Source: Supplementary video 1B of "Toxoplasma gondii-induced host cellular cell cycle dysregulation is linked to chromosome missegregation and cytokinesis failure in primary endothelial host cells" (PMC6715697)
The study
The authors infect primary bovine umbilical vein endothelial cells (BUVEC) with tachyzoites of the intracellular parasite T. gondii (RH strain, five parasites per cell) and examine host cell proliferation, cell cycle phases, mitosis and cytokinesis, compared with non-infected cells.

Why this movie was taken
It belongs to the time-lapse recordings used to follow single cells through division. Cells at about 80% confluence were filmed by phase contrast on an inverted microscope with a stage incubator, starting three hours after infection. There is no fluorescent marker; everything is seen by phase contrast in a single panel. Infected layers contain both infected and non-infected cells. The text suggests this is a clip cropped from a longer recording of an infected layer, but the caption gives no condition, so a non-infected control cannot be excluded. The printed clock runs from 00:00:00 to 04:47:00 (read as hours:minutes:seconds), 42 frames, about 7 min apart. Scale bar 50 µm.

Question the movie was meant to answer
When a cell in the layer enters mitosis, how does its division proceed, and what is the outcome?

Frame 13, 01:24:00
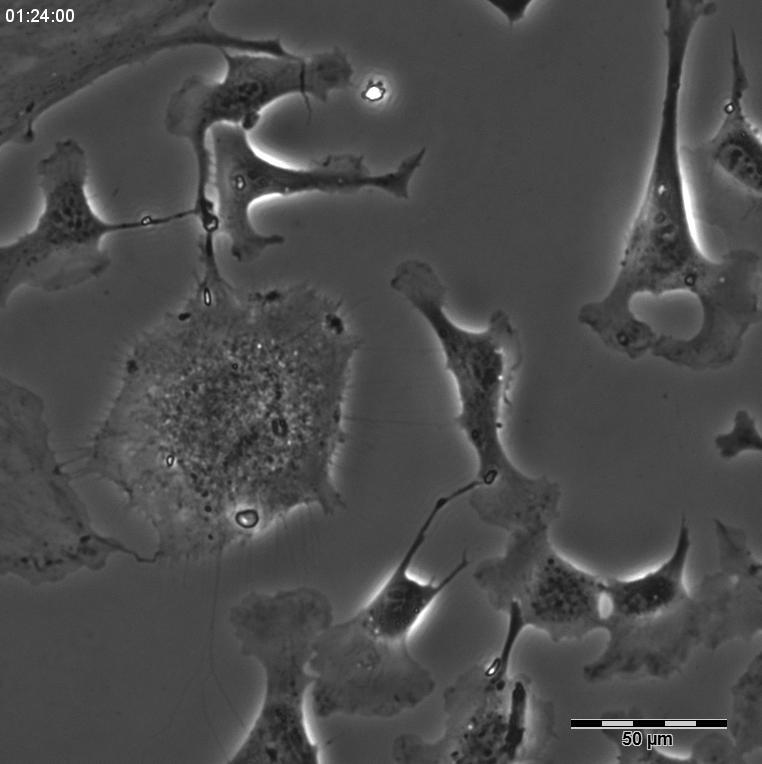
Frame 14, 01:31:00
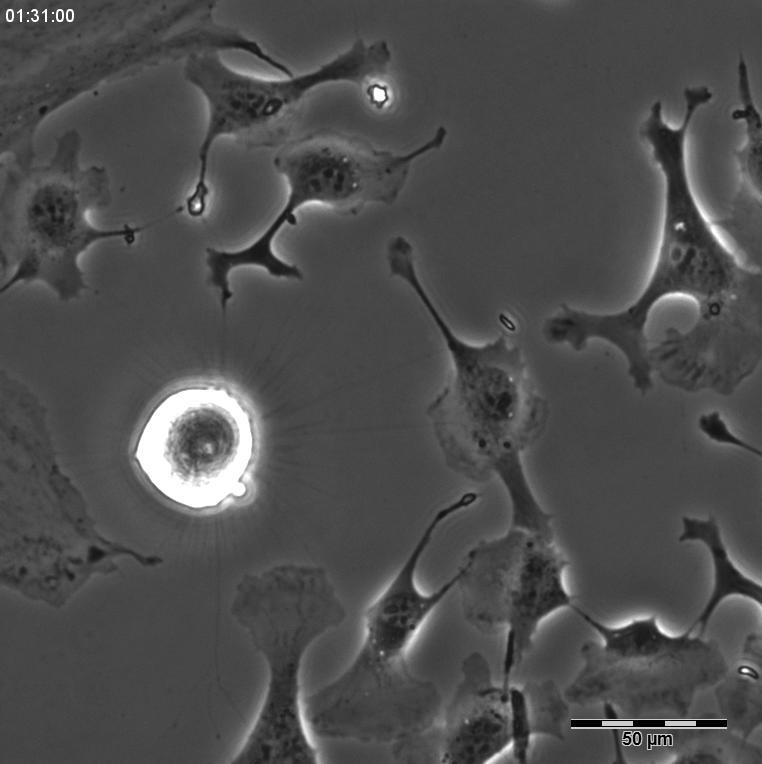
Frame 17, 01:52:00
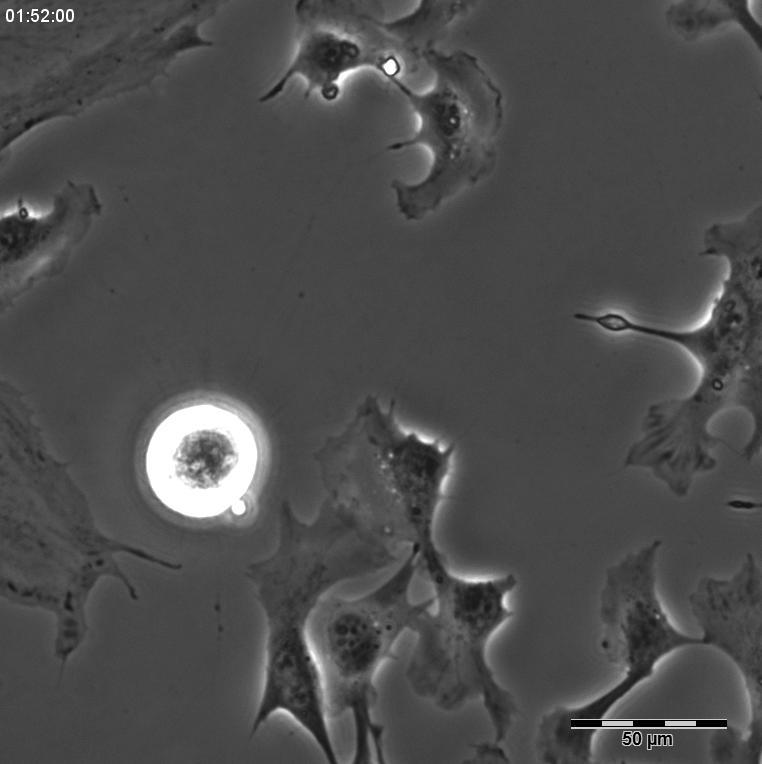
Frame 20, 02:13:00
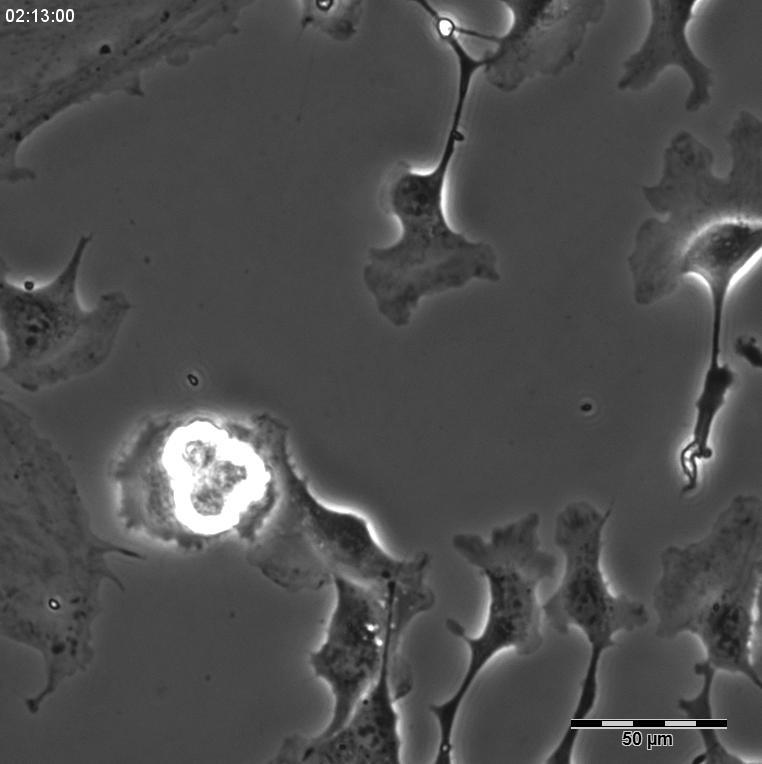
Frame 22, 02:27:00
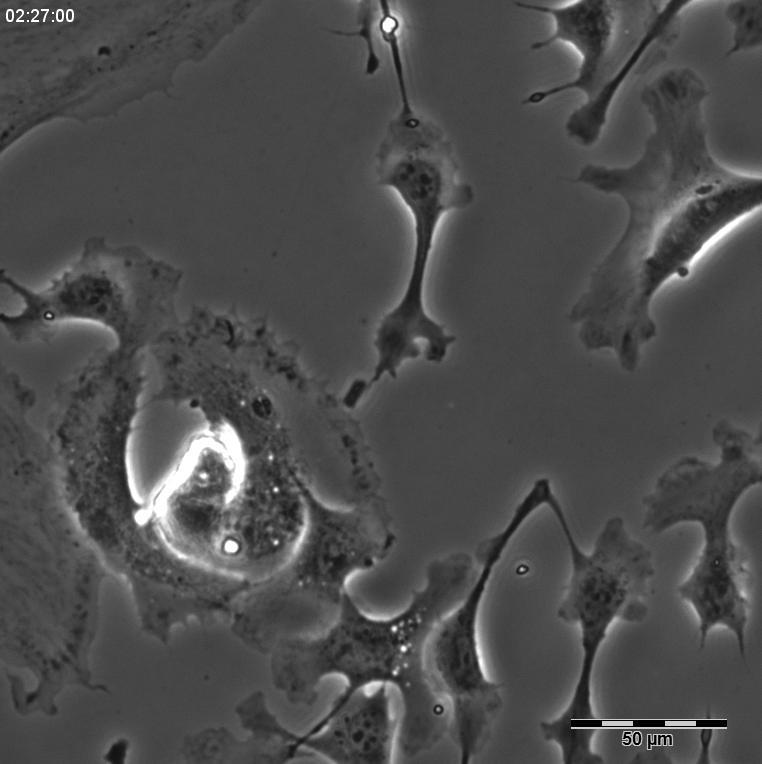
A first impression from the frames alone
A giant cell with two groups of nuclear clumps enters mitosis, holds about 35 min, then cleaves three ways. Seen: the cell rounds to a smooth sphere about 38 µm wide by 01:31, indents at several places at 02:06 and shows three lobes with three granular centres at 02:13. Two ordinary neighbours furrow about 14 min after rounding. Established: furrows form between spindle poles, and extra centrosomes favour multipolar spindles and slower checkpoint satisfaction. Inference: a previously failed division left a polyploid cell still able to cycle. This is the clearest abnormal division in the clip, but infection of this cell is not shown.

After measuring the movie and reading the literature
Giant cell pinches three ways, perhaps partly reunites
In one giant blood-vessel-lining cell, division began after a longer wait than in four neighbours and showed three lobes in one frame, but seems to have ended as one small separate cell and one giant cell with several nuclei.

This rests on one giant cell, with three lobes clear in one frame. Spindle poles, DNA, membranes and parasites are unlabelled, so mechanism and any role of infection are untested.

A very large, flat endothelial cell with clumped nuclear material is present from the first frame. It rounds between 01:24 and 01:31, stays a sphere to 01:59, indents at 02:06 and is three-lobed at 02:13. With its halo it is 37-41 µm across, against 23-24 µm for an ordinary free mitotic neighbour. Its round phase lasts 28-42 min; four neighbours furrow within about 7-21 min.

At 02:13 the outline has three indentations of 4-6 µm and the interior three granular centres; two unobstructed ordinary divisions give two opposite indentations. Against this, the outline test is not specific: the round giant and debris-touched neighbours also give shallow second or third indentations, and the frames just before and after 02:13 measure as mainly two-fold. I still accept three lobes at 02:13, because each has its own granular centre and the pinches are deep, but with less confidence about the spindle.

The first reader stopped too early. From 02:20 the cell spreads as a crescent and a sheet with a raised lobe between. The lobe sinks into the sheet, and a line between two granular areas at 02:55 is gone at 03:02. One cell clearly separates; the crescent's lower part detaches from it and later looks continuous with the giant. The last frames show a giant with several nuclear outlines. My best reading is multipolar cleavage only partly completed; overlap instead of fusion remains possible.

The supplement agrees with that end state: a 'single infected cell that still contains two nuclei after cell division'. The paper shows multipolar anaphase and extra centrosomes in binucleated infected cells and names tripolar mitosis, yet says its live imaging showed most binucleate infected cells failing to divide or forming only two daughters. The three-way stage is not described there.

The kind of event is known: live imaging of asbestos-treated cells lists incomplete multipolar mitoses as an origin of binucleated cells, and polyploid cancer cells often divide multipolarly. What is left is one further example.

Infection as cause is not supported by this clip: the cell was already giant at the start and no vacuole is identifiable. Movie 1A shows two-way furrows where readable and no giant cell dividing. Labelled centrosomes and membranes in infected and uninfected giant cells would decide.

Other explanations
1. Bipolar mitosis with a large bleb or uneven re-spreading (about 20%). For: frames 19 and 21 are mainly two-fold and only one cell clearly separates. Against: frame 20 has three deep indentations and a granular centre in each lobe.
2. Tetrapolar division with a lobe hidden in depth (about 10%, overlapping the main reading). For: a left skirt spreads already at frame 20 and the crescent later has two parts. Against: no fourth centre seen.
3. Three complete daughters overlapping, not fused (about 25%, outcome only). For: phase contrast cannot separate stacked sheets. Against: the raised lobe and its boundary vanish (25-27) and the giant moves as one sheet with clustered nuclear outlines.
4. Infection drives the abnormality (untested). For: the caption calls the cell infected; RH-infected binucleated cells have extra centrosomes. Against: already giant at the first frame, no parasite vacuole identifiable, and 7.5% of non-infected cells are binucleated.
5. Longer round phase from checkpoint delay or just more chromosomes or volume: cannot be separated with n = 1.

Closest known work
Nearest outside the source: PMC5355243 (passages opened): live imaging of asbestos-treated cells; binucleated cells divide tripolarly, and 'incomplete multipolar mitoses' are an origin of binucleated cells. Same kind of event; cells and trigger differ, and it has DNA follow-up.
PMC6715697 (source, opened): same cell and end state; multipolar spindles in fixed cells; no live three-way cleavage described.
PMC6721694 (passages opened): polyploid cancer cells from cytokinesis failure or fusion divide multipolarly more often than bipolarly; cites 48% of tetraploid RPE-1 cells dividing into three or more.
PMC10915083 (passages opened): same group's other strains; multipolar spindles with RH, not Me49 or NED.
PMC7366594 (passages opened): Besnoitia, no rise in multinucleate cells. PMC10996137 (searched, no match).
Left as new: only one live example in a T. gondii-exposed primary endothelial layer.

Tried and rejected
Indentation count alone was rejected as a test: round giant frames 14-18 and debris-touched ordinary cells also score two or three. Automatic dark minima include halo-edge points; only interior dark points were used. Movie 1A sizes in µm were dropped because its scale bar was misread; only relative sizes were compared. Frames 4-6 and 34-35 were not used as clean shape controls. Literature searches for multipolar host-cell division with T. gondii returned no live three-way case; a check found the follow-up papers.

